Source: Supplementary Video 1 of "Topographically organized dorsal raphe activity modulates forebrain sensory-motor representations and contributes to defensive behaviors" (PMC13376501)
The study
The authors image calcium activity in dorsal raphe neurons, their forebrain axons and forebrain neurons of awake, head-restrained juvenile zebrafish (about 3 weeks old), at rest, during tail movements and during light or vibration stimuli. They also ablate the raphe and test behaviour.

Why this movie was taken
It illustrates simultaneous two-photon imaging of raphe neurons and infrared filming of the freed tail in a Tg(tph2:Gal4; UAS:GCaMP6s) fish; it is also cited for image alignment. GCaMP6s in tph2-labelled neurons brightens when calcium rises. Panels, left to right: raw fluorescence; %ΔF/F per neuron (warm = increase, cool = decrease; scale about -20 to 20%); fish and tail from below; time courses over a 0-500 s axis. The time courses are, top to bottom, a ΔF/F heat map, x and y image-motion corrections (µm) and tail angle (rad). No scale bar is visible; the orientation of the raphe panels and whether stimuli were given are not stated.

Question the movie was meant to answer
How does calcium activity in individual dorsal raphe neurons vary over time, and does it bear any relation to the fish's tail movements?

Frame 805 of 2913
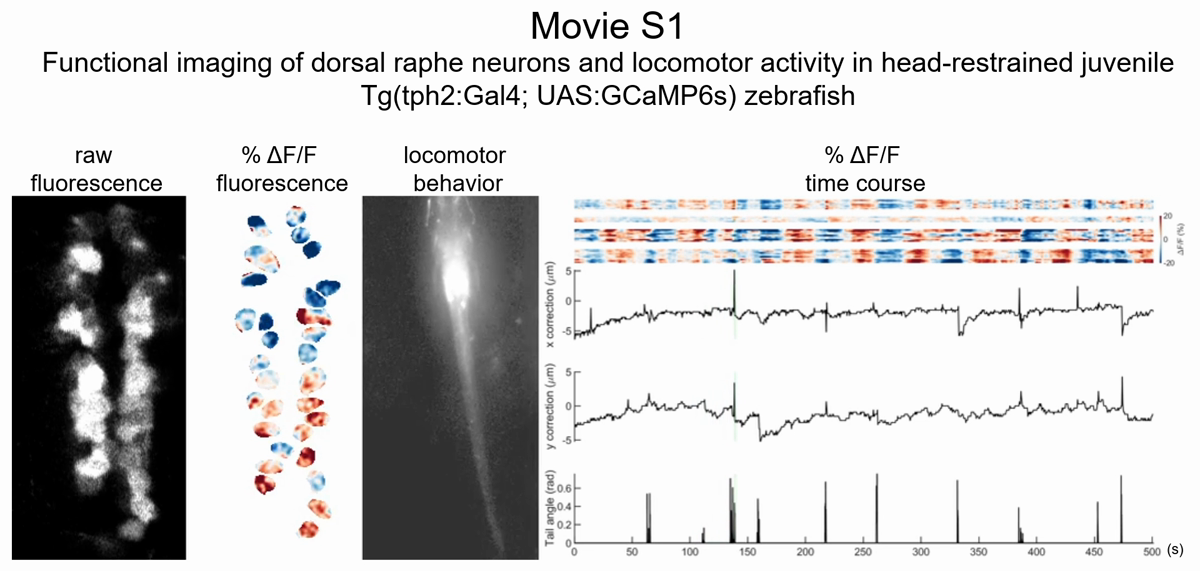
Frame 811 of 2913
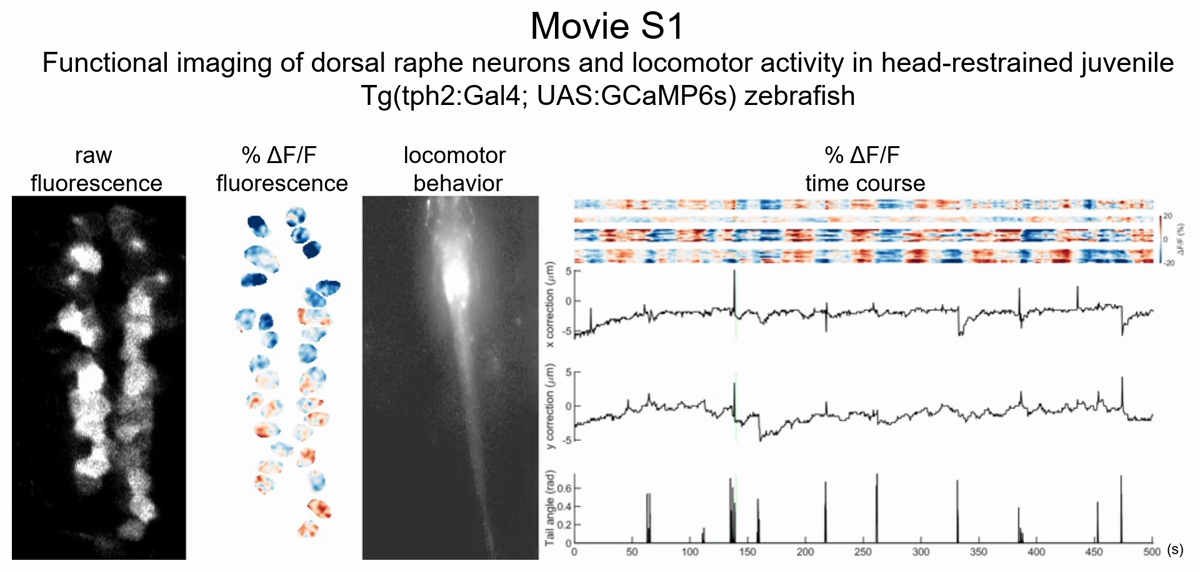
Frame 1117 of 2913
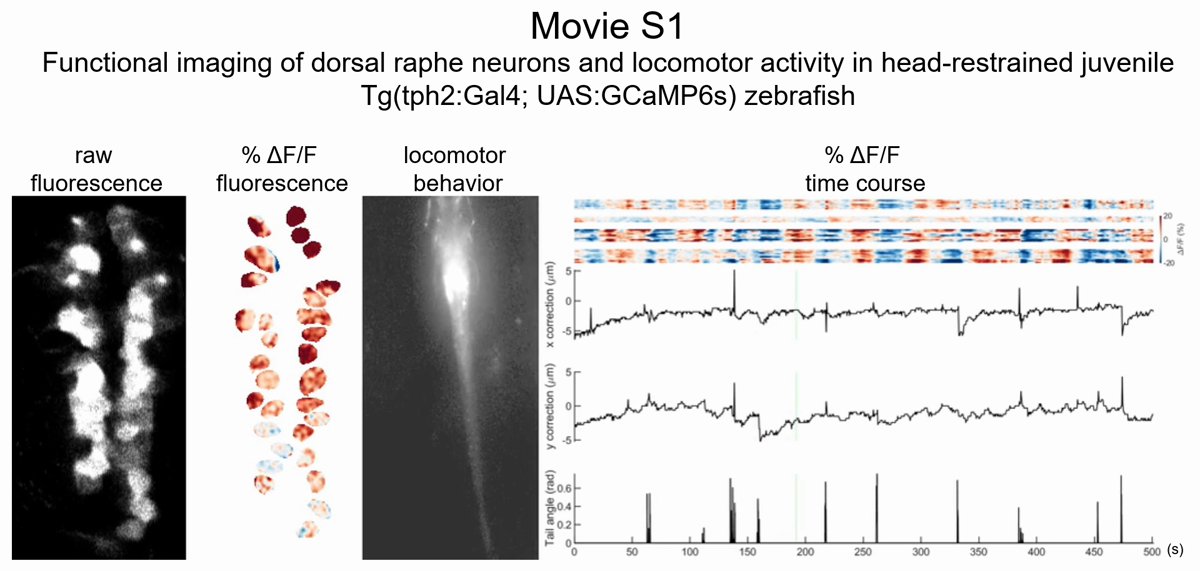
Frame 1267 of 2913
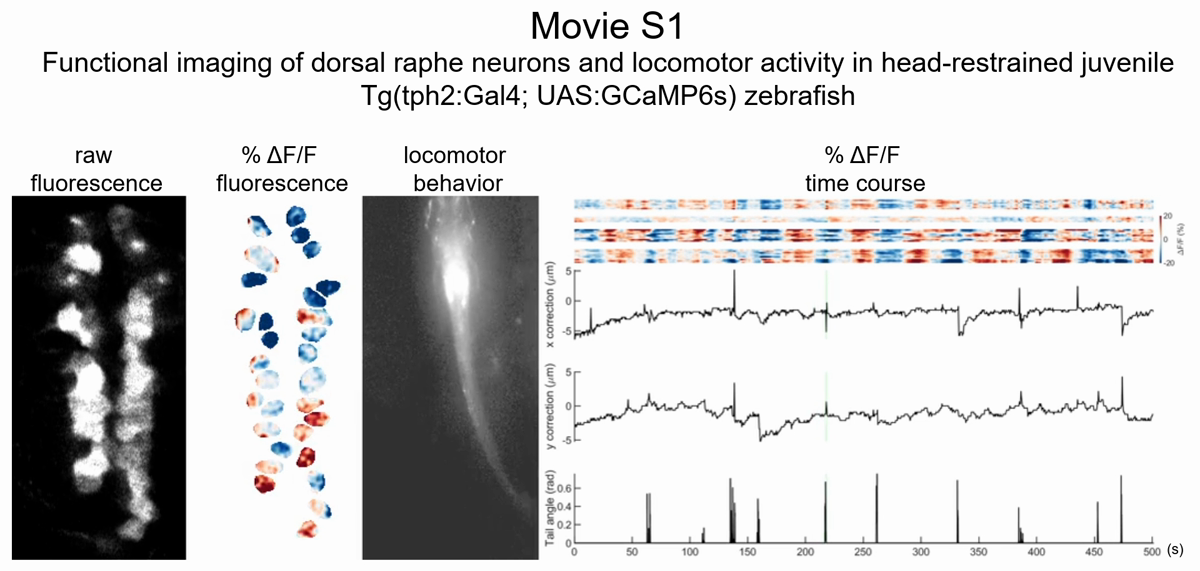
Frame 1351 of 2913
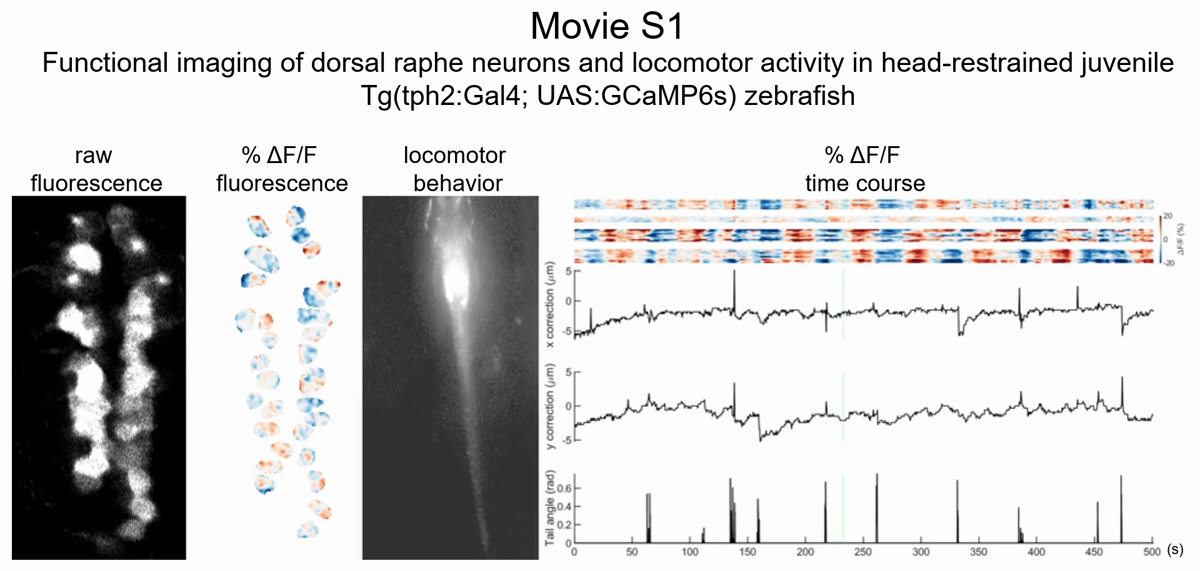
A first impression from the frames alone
A small group falls deeply before several bouts and recovers to a strong high between them. Seen: members of this group are low before tail movement in frames 749 (partly), 1248 (before 217 s), 1913 (before 332 s, tail straight), 2569-2578 (before 452 s) and 2744 (before 473 s, tail straight). Most are strongly raised in frames 1717, 2079, 2412 and 2911, well away from bouts. They are near baseline rather than low before the 262 s bout (frame 1497). Inference: a falling level in this group may mark rising bout probability. Alternatively, a tension or posture change before the bout may shift the tissue. The notes stress post-bout drops and do not describe this pre-bout low as recurrent.

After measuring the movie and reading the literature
Some serotonin-area cells bottom out at tail flicks
In one young zebrafish, three matched cells in the brain's main serotonin centre were already deeply dim seconds before 5 of 10 tail flicks and reached their lowest point around 8 of 10, but they did not clearly foretell flicks better than small shifts of the image did.

Three dorsal raphe cells picked out by the first reader, an adjacent inner pair and a small soma nearer the front, form a real ensemble in this fish. They rise and fall together (r 0.88-0.93), as does one cell across the midline, while the cell touching the pair hardly follows (0.12). Raw fluorescence shows the same cycles.

Two tests went against the forecasting idea. The image-motion corrections alone predict a bout 2-10 s ahead as well as or better than the cells (AUC 0.74 and 0.72 against 0.69), and adding the cells to them brings no significant gain (p 0.093 in ΔF/F, 0.21 in raw). Five of ten bouts also have no deep low 5-2 s earlier. By the plotted tail trace, only four of nine deep lows contain or precede a bout within 10 s. No second fish or reference channel exists.

What stands is timing around the bout. The ensemble is deeply low 5-2 s before five of ten bouts (134, 216, 330, 451, 471 s). Its minimum lies within 2 s of eight of ten bouts where shifted traces give 1.6 and the population mean gives two; without lag correction it is seven of ten. It is higher 10-16 s later after ten of ten (nine of ten in raw). The mean pre-bout level is below chance (p 0.006), about 0.05 after allowing for 31 cells, or 0.004-0.006 with the lag correction. Two front cells do the opposite, and some other cells share the low, so the trio is not unique.

Image shift is unlikely to be the whole story. Between highs and pre-bout lows whole cells and nearby neurites dim, interleaved cells do not, and little moves. Depth motion cannot be excluded. The best account is a slow behavioural state seen both in posture and in these cells; some lows may follow unscored movement (a flick at 12 s). Cause is untested.

The paper plots slow ensembles with and without locomotion and analyses post-bout change against a 5 s baseline. Its averages slope slightly down before onset without comment, its example inhibited trace shows no consistent deep pre-bout low, and Fig. 2D merges the pair with its unlike neighbour. The nearest paper opened reports high raphe activity in quiescence and low in locomotion. What remains new is a bout-locked minimum in a subset of cells in one fish: an extension of a known relation, worth testing on the authors' other fish.

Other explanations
1. Tension or posture rises before the bout and shifts tissue. For: x/y corrections predict at least as well; group adds nothing significant to them; x/y explain 19-25% of its variance. Against as an optical artefact: correlation with x/y only -0.04/0.26, whole cells dim, same-plane neighbours do not. Pure image artefact 0.15; shared behavioural state seen in both 0.45.
2. Chance alignment of a slow rhythm. For: 10 events, one fish, group chosen from this recording, five bouts lack a deep low, ROI-corrected pre-bout p about 0.05 without lag correction. Against: minimum timing 8/10 versus 1.6 expected. 0.15.
3. Smoothing spreads a drop backwards. ΔF/F steps are correlated over 1-2 s. It can create part of the last 2 s, but not the falls already deep at 5 s or the raw-panel result. 0.1 as a main cause.
4. Response to earlier unscored movement. For: tail flick at 11-12 s before the 16 s low (frame 66), x-correction spike near 435 s. Against: no clear flick in the sampled frames 2531-2576 (every 5th frame only). 0.15.
5. Ordinary post-bout inhibition, as the paper describes. Fits 383 s, where over half the fall follows onset, and may contribute at 62, 110 and 260 s, where the low deepens at the bout. Does not fit 134, 216, 330, 451, 471 s. 0.15.
(Not mutually exclusive.)

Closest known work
Nearest opened: PMC13384494 (passages). Larval zebrafish DRN activity is high in quiescence and lower in locomotion; DRN 5-HT activation induces quiescence. Same sign. Left as new here: single-bout timing in a subset of cells, in one juvenile fish.
PMC13376501 (source, opened): same data type; reports post-bout change, and plots a small unremarked pre-bout slope.
PMC10959952 (opened, passages): strong DRN 5-HT activation with reduced locomotion, minutes long, after alarm substance.
PMC10665817 (opened, passages): mouse DRN 5-HT signal rises at mobility onset, the opposite sign.
PMC8260785 (opened, passages): zebrafish hindbrain activity rises seconds before saccades; other circuit and sign.
PMC4751628 (opened, passages): rostral tph2 cells inhibited by light; not bout-aligned.
PMC5308893 (abstract in search only): mouse 5-HT activation suppresses locomotion.

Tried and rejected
'Low before every bout': rejected, 5/10. Population mean as predictor: rejected (AUC 0.54, p 0.37). Group as predictor beyond x/y: not supported. Rigid shift as sole cause of dimming: unlikely. Local-patch registration (r about -0.4 with the group) points towards movement but is ambiguous, because dimming of the group moves the patch's apparent centre. Colour inversion is approximate (mean colour distance 10.8; clips near 20), so amplitudes are display units; timing was checked in the raw panel. The 1.7 s lag is estimated from tail-panel motion (best at two 0.86 s samples), so corrected and uncorrected values are both given. The group was chosen from this recording; maximum statistics only partly correct for that.

